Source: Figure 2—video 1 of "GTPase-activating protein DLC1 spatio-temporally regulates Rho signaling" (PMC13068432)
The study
The authors work with REF52 rat embryo fibroblasts. DLC1 (Deleted in Liver Cancer 1) is a GTPase-activating protein (GAP), a type of protein that switches Rho GTPases off; it is known to bind focal adhesions and the plasma membrane. They compare normal cells with cells lacking DLC1, using live imaging, a Rho activity biosensor and light-controlled Rho activation.

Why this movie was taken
It is part of the basic description of how cells with and without DLC1 spread after replating on fibronectin-coated glass. It shows late spreading, about 1 h after reseeding. Two panels, one cell each: left, control (wild-type, labelled Ctrl); right, DLC1 knockout made with CRISPR/Cas9 (labelled DLC1 KO). Both express Lifeact-mCherry, which labels F-actin. Contrast is inverted, so darker means more Lifeact signal. The printed clock (min:sec) runs from 00:00 to 10:00; about 61 distinct frames suggests about 10 s between frames. Scale bars 20 µm (printed in the frames).

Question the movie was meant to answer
How do F-actin organisation and cell-edge behaviour compare between control and DLC1 knockout cells during late spreading?

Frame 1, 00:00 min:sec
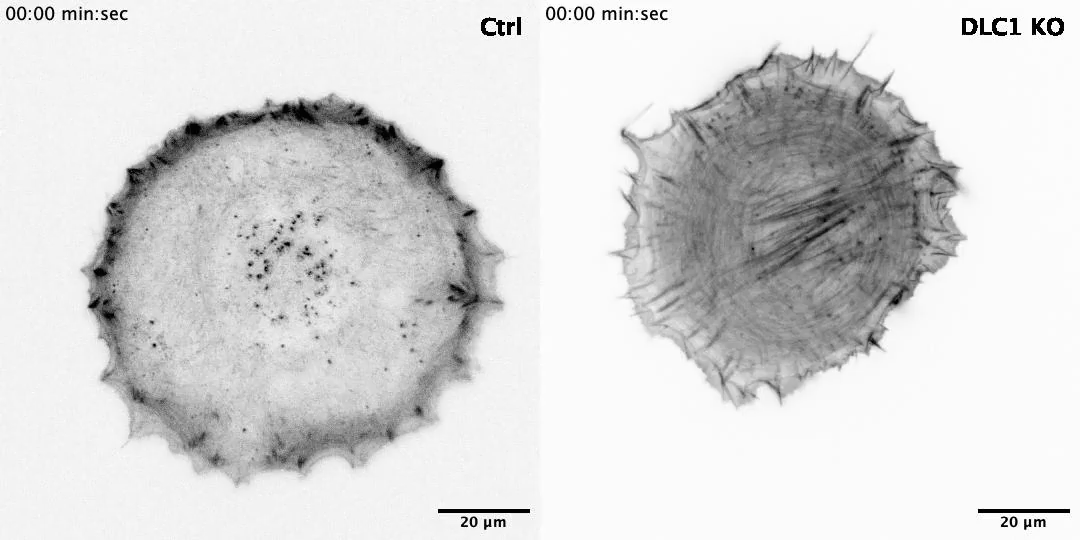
These fibroblasts are about an hour into spreading on fibronectin, where integrins bind the coating and build adhesions that couple the actin network to the glass. In general, Rac and Arp2/3 drive the branched actin that pushes the edge outward, while Rho acts through formins and ROCK to assemble bundles and activate myosin II, which pulls on the adhesions. DLC1 switches Rho off, so its loss should tip this balance toward bundling and contraction; the movie asks how that alters actin and edge behaviour.

The control cell is already broad and nearly round, about 90 µm across. Its F-actin is concentrated in a peripheral band with short, dense bundles, probably anchored at adhesions, and its edge curves inward between small points, as expected of a membrane under tension between anchors. Its interior has actin puncta, possibly endocytic or podosome-like, but few thick fibres.

The knockout cell is smaller, about 75 µm, and its interior is filled with concentric actin arcs crossed by a central set of thick parallel bundles resembling stress fibres. Outside the arcs lies a thin, actin-poor rim pierced by radial spikes. This fits excess Rho output, but Lifeact reports actin, not Rho activity, and one still frame cannot tell protruding edges from retracting ones.

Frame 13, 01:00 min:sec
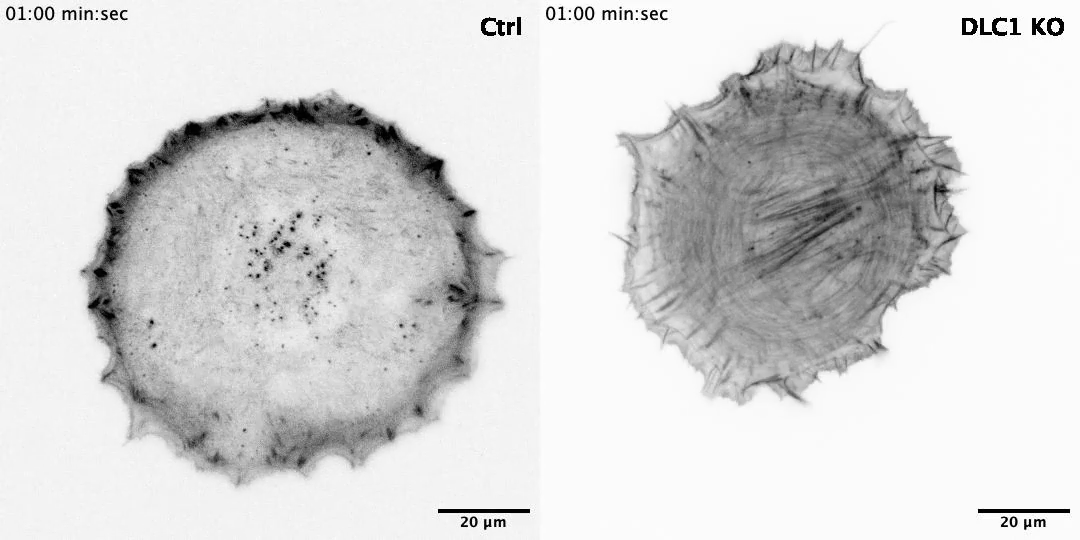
The knockout cell is reworking its margin within seconds, while the control barely moves. In the knockout, the rim advances a few micrometres at one end, with thin lamella opening beyond the arcs. The neighbouring edge is drawn into a concave curve, and another notch deepens on the opposite side. Dense actin folds appear along the edge and fade or shift within tens of seconds, as expected of ruffles, where membrane pushed out by actin assembly lifts or folds instead of staying attached. The cell's area grows by about 2% over the minute, so protrusion slightly outpaces retraction and the cell is still spreading.

Its central bundles and arcs persist, so the turnover is mainly peripheral. Excess Rho-driven contraction could be pulling back weakly anchored edge, but faster actin assembly or poorer adhesion would look similar.

The control's points and inward curves stay in place, consistent with stable anchorage. Many of its central puncta also last the full minute, which argues against brief endocytic actin bursts and favours longer-lived, perhaps podosome-like, structures.

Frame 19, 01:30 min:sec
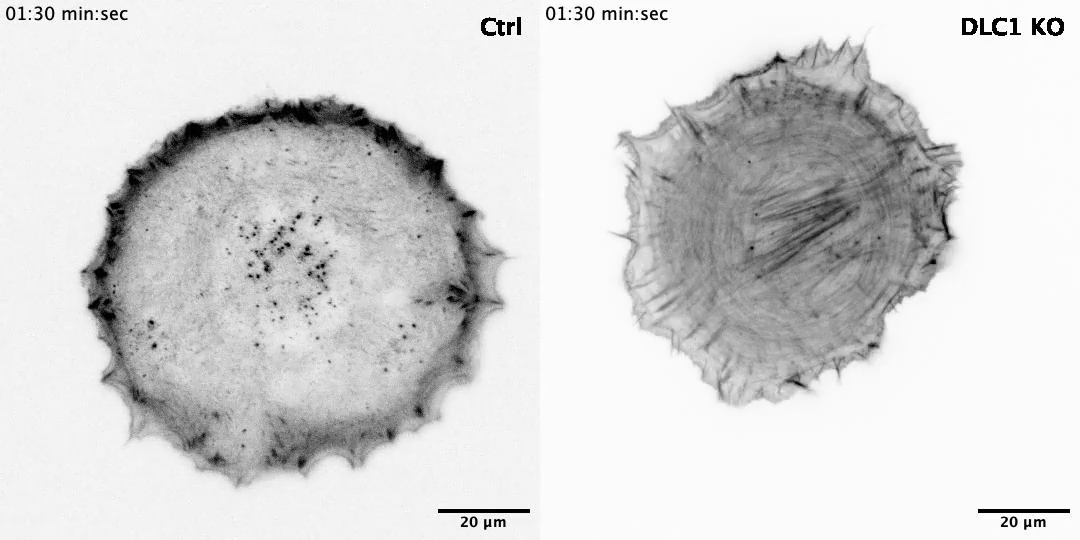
The knockout cell is now pulling in part of its margin. Along the side facing away from the control, some pointed protrusions shorten by roughly 2–3 µm in 30 s. As they withdraw, F-actin concentrates into a dense strip along the edge, with a compact knot beside it. One flank of the end lobe also draws in and darkens, and the long, thin process at its tip is lost. Spikes elsewhere persist, so the retraction is local.

The nearby arcs and central bundles hardly move, so this is not contraction of the whole network. Poorly anchored rim is probably collapsing or folding back, which would crowd its actin and could explain the dense strip; new actin assembly or local myosin pull could also contribute. This fits excess Rho output but does not show it, because neither Rho nor adhesions are labelled.

The control keeps its outline, peripheral band and most central puncta, which supports stable anchorage and long-lived puncta.

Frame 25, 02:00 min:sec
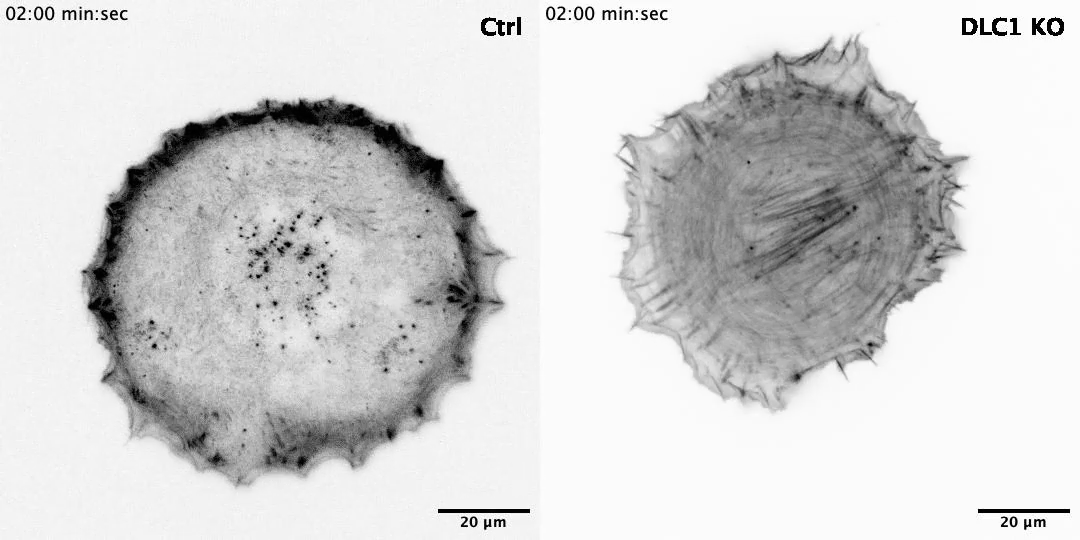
The knockout cell is extending again along the side that had just pulled in. The adjoining flank's dark edge disperses within about 10 s; the dense actin strip thins more slowly, leaving a short bundle at 01:50 behind rim that has already reopened beyond it, with fresh spikes reaching roughly 2 µm outward by 02:00. The retraction was therefore brief and reversible. Folded membrane probably flattened while new actin pushed the edge out; the strip's loss within about half a minute argues against a stable contractile bundle.

On the lower flank, the margin instead tightens into a straighter, actin-rich line with spikes projecting beyond it. These could be retraction fibres left at residual attachments, or newly built filopodia. Neighbouring stretches of edge thus cycle out of step, while the arcs and central bundles hold, so the instability remains in the rim.

The control again keeps its outline, but its Lifeact signal has risen by about a quarter since the start, in step across band and interior. A cell-wide gain in F-actin is possible, yet so uniform a rise could equally come from focus or illumination. Against it, fine new puncta cluster on both lower flanks, beyond the persistent central rows and small rings, an arrangement compatible with podosome-like clusters, though F-actin alone cannot identify them.

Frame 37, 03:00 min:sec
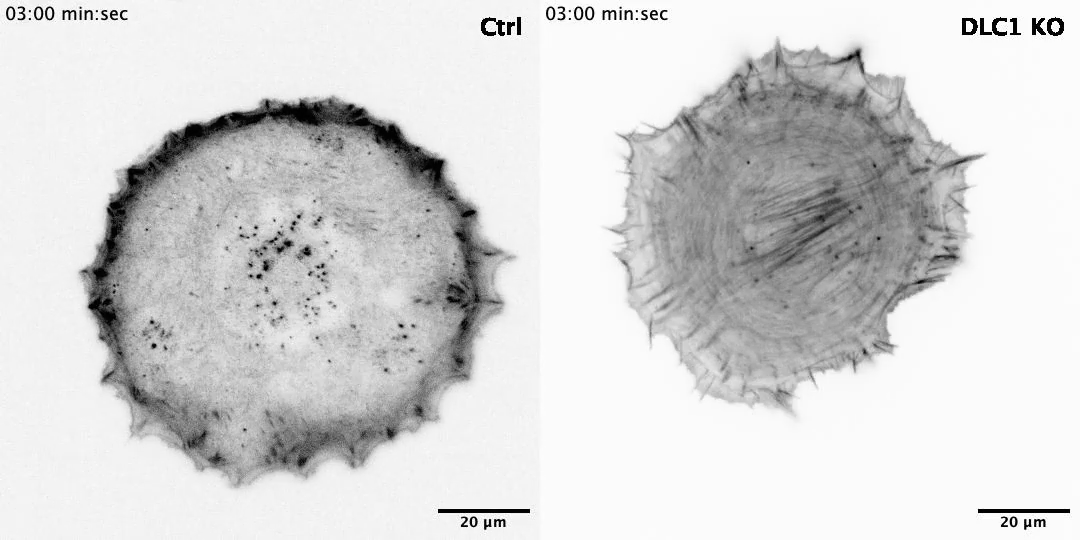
The knockout cell is now advancing more than it retracts along the side facing away from the control. Thin rim fills in between spikes and moves out about 2–3 µm in the minute, and one thick spike lengthens by a similar amount. Because its tip moves away from the cell, this spike is growing like a filopodium rather than being a fibre left by retreating edge. From about 02:40, a thin, jagged sheet also spreads into the hollow beside the end lobe, probably by branched actin assembly, while the lobe's own tip draws back about 2 µm and becomes actin-dense.

Lower on this side, curved actin folds appear and disperse within tens of seconds, again as expected of ruffles. Losing DLC1 has therefore not stopped protrusion: single stretches of edge come and go, yet the cell now covers about 6% more area than at the start, so part of the new edge is kept. The inner arcs and central bundles persist throughout.

The control keeps its anchor points and curved edge, with no comparable advance or retraction. Its Lifeact signal peaks near 02:30, about a third above the start, then begins to fall, so a large cell-wide change in signal, whether real actin assembly or a focus or illumination drift, passes without moving the edge.

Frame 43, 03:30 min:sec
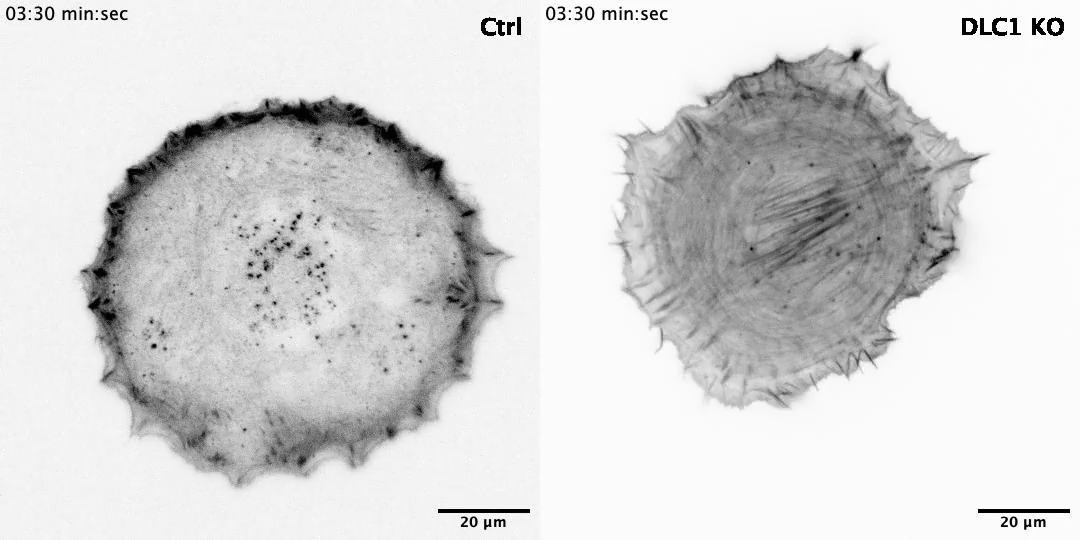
The knockout cell is now protruding and withdrawing at once around its end lobe. Thin rim advances roughly 3 µm into the hollow between the lobe and the thick spike. Meanwhile the outer corner of the jagged sheet that spread there earlier draws back to a narrow point, so the sheet changed shape rather than being lost. On the lobe's opposite flank, a pointed protrusion shortens by a few micrometres and the margin becomes actin-dense, as in the earlier retraction.

Below the thick spike, small actin bundles cross and gather into a compact knot within 20–30 s while thin rim remains beyond them. They are probably being swept sideways or zipped together in loosely attached membrane, although myosin pull is possible. The thick spike itself persists, so some extensions outlast the surrounding rim.

The central bundles and arcs hold, keeping the instability peripheral. The control's outline and puncta show no clear change.

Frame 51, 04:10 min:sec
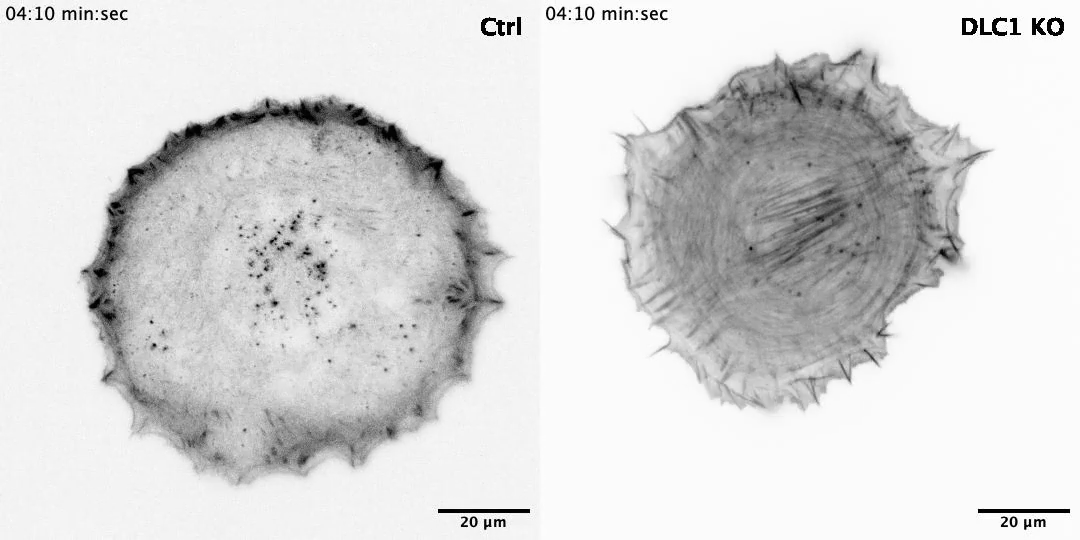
The knockout cell has run another fold-and-reopen cycle, on the flank of the end lobe that was drawing in. By 03:40 a ragged, actin-dense ruffle covers this margin. Over the next 20 s, radial bundles several micrometres long stand out, their inner ends reaching the outer arcs. By 04:10 most have thinned and faded, though one thick, oblique bundle is still dense, and pale rim has reopened beyond them. Such brief bundles are probably spikes folded back with the membrane rather than maturing stress fibres, though short-lived contractile bundles are possible.

The knot below the thick spike shifts a few micrometres outward to the edge, where its hazy border suggests membrane lifting off the glass. This weakens a simple inward myosin pull and favours ruffling. Beside the thick spike, the sheet is reshaped into sharper spikes, and thin spikes also lengthen on the side facing the control.

The central bundles and arcs persist. The control's anchor points, peripheral band and main puncta clusters remain in place.

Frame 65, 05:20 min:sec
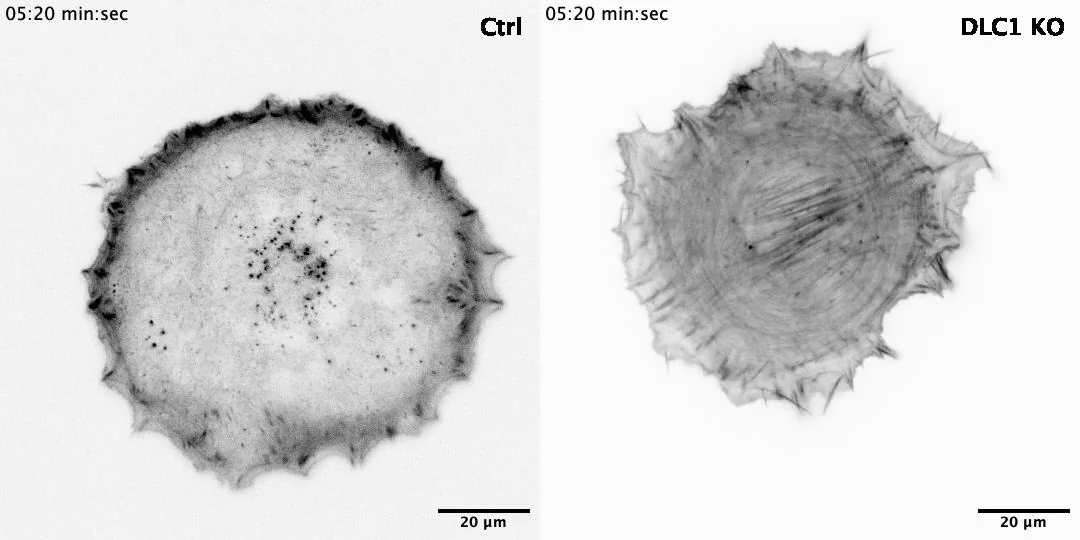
The knockout cell is mainly extending, webbing over the gaps between its spikes. Below the thick spike, the hollow edge fills with a thin, ragged sheet that bulges outward by about 3 µm, and the spike ends up bent along the sheet's corner. On the side facing the control, rim likewise fills the bays between pointed spikes. Branched actin is probably pushing membrane out while the spikes act as struts, so loss of DLC1 leaves protrusive machinery working.

The gain is not uniform. The knot site keeps splaying into short spikes and re-condensing without lasting advance, and by 05:20 the end lobe's reopened flank has gathered a new dense actin fold. This recurrence at the same places suggests locally weak anchorage, though adhesions are unlabelled. The interior is not static either: outer arcs have crept inward by roughly 1 µm since the start, as expected of slow actomyosin flow, and the main central bundle has lost about a fifth of its contrast.

The control keeps its anchored outline but sends out one small tuft of fine processes. Its first pieces come into view from 04:20 as faint fragments just off the edge, so it is probably lifted membrane settling onto the glass. Some outlying puncta look fainter, but Lifeact signal dips across the whole cell near 04:30; the central clusters remain.

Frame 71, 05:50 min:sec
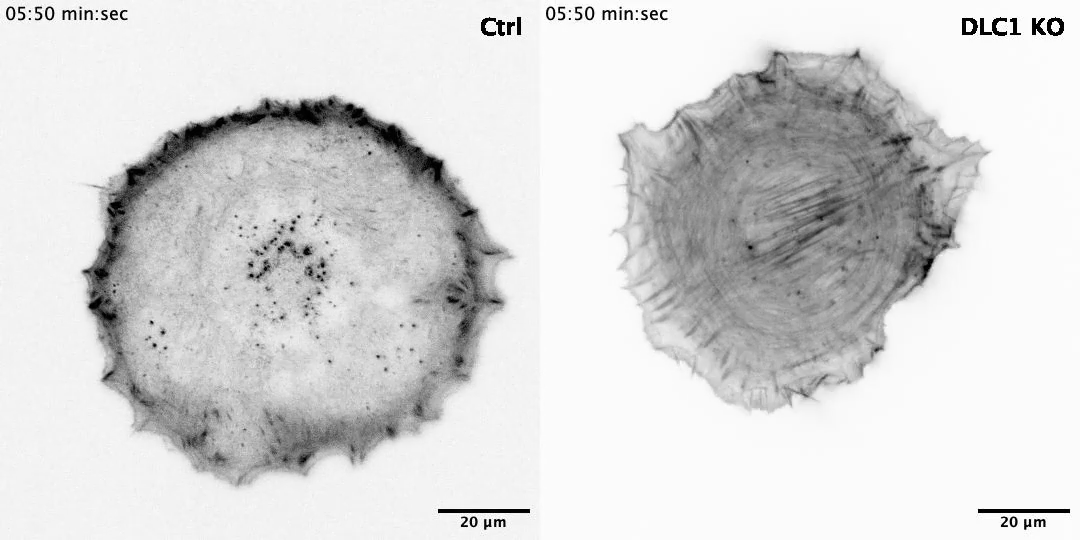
The knockout cell has lost its splayed corner at the recurrent knot site in one fast step. Until 05:30 its spikes still jut outward; by 05:40 they have gone, the edge there has drawn in by roughly 5 µm, and F-actin is packed into a strip along the margin that is denser still at 05:50. A spike farther along the lower flank shortens by about 3 µm in the same 10 s. Such speed is well above typical actomyosin flow in spreading fibroblasts, so weak attachments probably let go and tensed membrane recoiled or folded back. Myosin may have supplied the tension, but neither it nor adhesions are labelled.

The end lobe's flank is at the opposite stage: its dense fold spreads out by 05:30, leaving pale rim again by 05:50. The central bundles and arcs hold, so the recoil remains local.

The control keeps its anchored outline and central puncta; its small tuft thins to essentially one fine process.

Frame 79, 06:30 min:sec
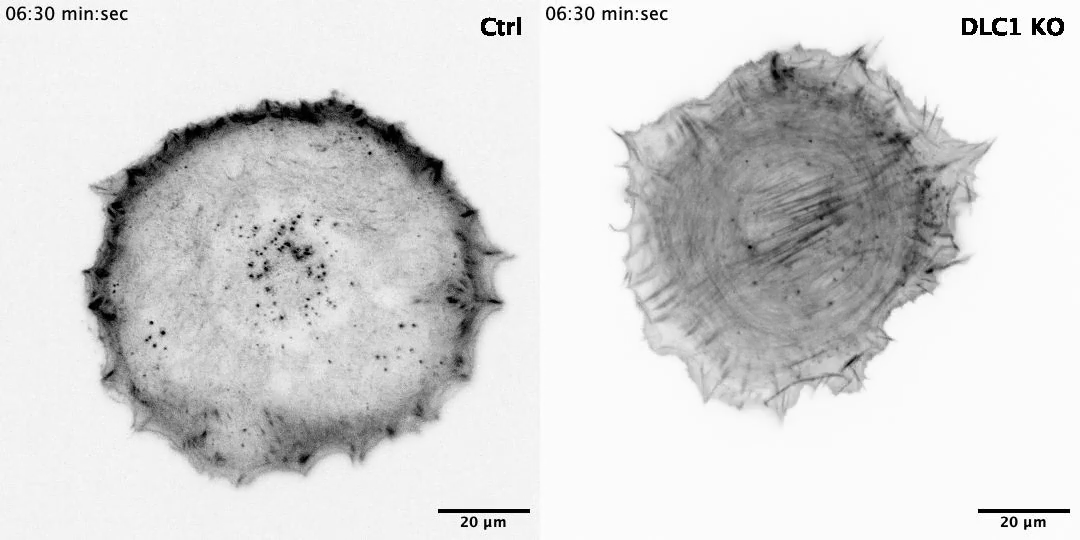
The knockout cell is reopening the margin that recoiled. The dense strip is intact at 06:00, but by 06:10 it is breaking up and a spike about 9 µm long juts out from it. Filopodia usually take tens of seconds to grow that far, so an existing bundle probably swung or unfolded outward. By 06:30 the spike has changed angle and pale rim with new short spikes surrounds it, showing that the collapse was reversible, as folding predicts.

Between this site and the thick spike, the webbed sheet pulls in by 06:10, leaving a hollow with a dense, bowed margin, then refills within 20 s; small actin puncta are left behind this margin, where a second fold had gathered at 06:00. The end lobe's flank re-condenses into a knot by 06:10, then rim bulges past it. This repeated cycling favours renewed actin assembly on poorly held membrane over sustained contraction. The central bundles and arcs hold.

The control's tuft broadens into a small pointed sheet, so its edge can protrude locally, while its main anchors and central puncta clusters persist.

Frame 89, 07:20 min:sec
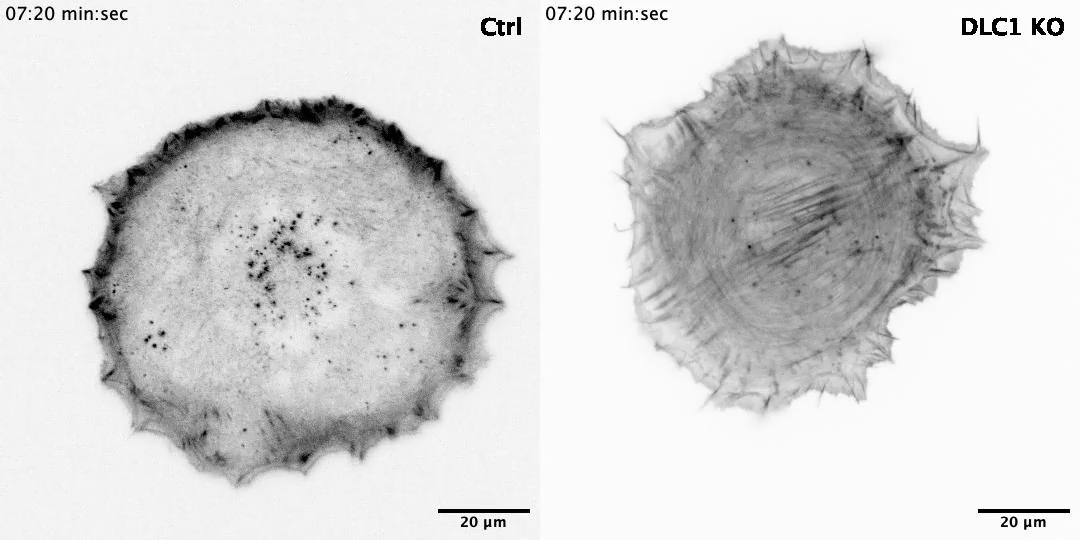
The knockout cell is opening its rim at several sites as dense actin folds disperse. At the end lobe, the knot first broadens, appears at 06:50 as a short bundle angled inward, then shifts to the edge and is gone by about 07:10, leaving pale rim roughly 2 µm farther out. The bundle left at the recoil site shortens into a thick bar by 06:40 and vanishes by 07:00, replaced by webbed edge with new spikes, and the dense strip along the cell's far end also fades. Such quick switching again suits bundles folding and unfolding with loose membrane.

The thick spike does not stay a simple strut: after 07:00 its tip turns sideways while a smooth, inward-curved edge forms beside it, probably membrane under tension between attachment points. Small puncta and short streaks persist just behind this margin, possibly fold remnants or new adhesion-linked actin. The central bundles and arcs hold.

The control keeps its anchors, peripheral band and main puncta clusters, with its small pointed sheet still present.

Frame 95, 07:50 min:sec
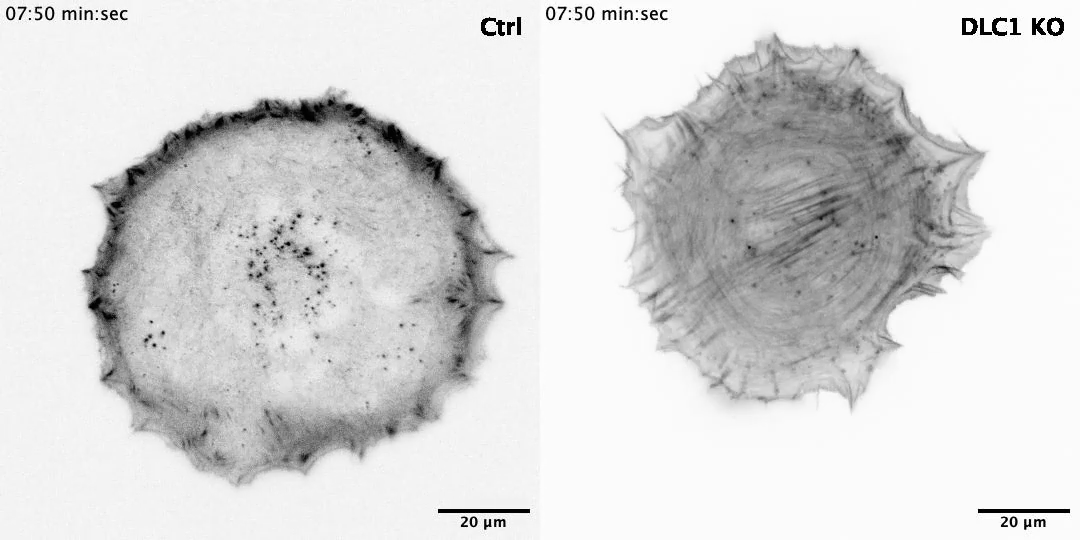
The knockout cell is trading its ragged margin for smoother, inward-curved edges between sharp corners, most clearly below the thick spike and in the recoil-site hollow. Scalloping of this kind suggests membrane under tension between attachment points, so this rim can hold for at least tens of seconds. The thick spike's sideways tip shortens by 07:30 and is absorbed into a pointed corner by 07:50, probably by folding back or pulling in.

At the cell's far end, outer spikes withdraw by about 2–3 µm, leaving a smoother edge with short, dense actin strips just inside it. Meanwhile, the fold on the end lobe's flank splays into fine spikes by 07:40, then clears to pale rim. The central bundles and arcs persist.

The control sends a small, fuzzy ruffle about 2 µm beyond its peripheral band, while the dense bundles beneath stay put. Its edge can therefore protrude without disturbing apparent anchors. The main puncta clusters also remain, now for nearly eight minutes, further favouring long-lived structures.

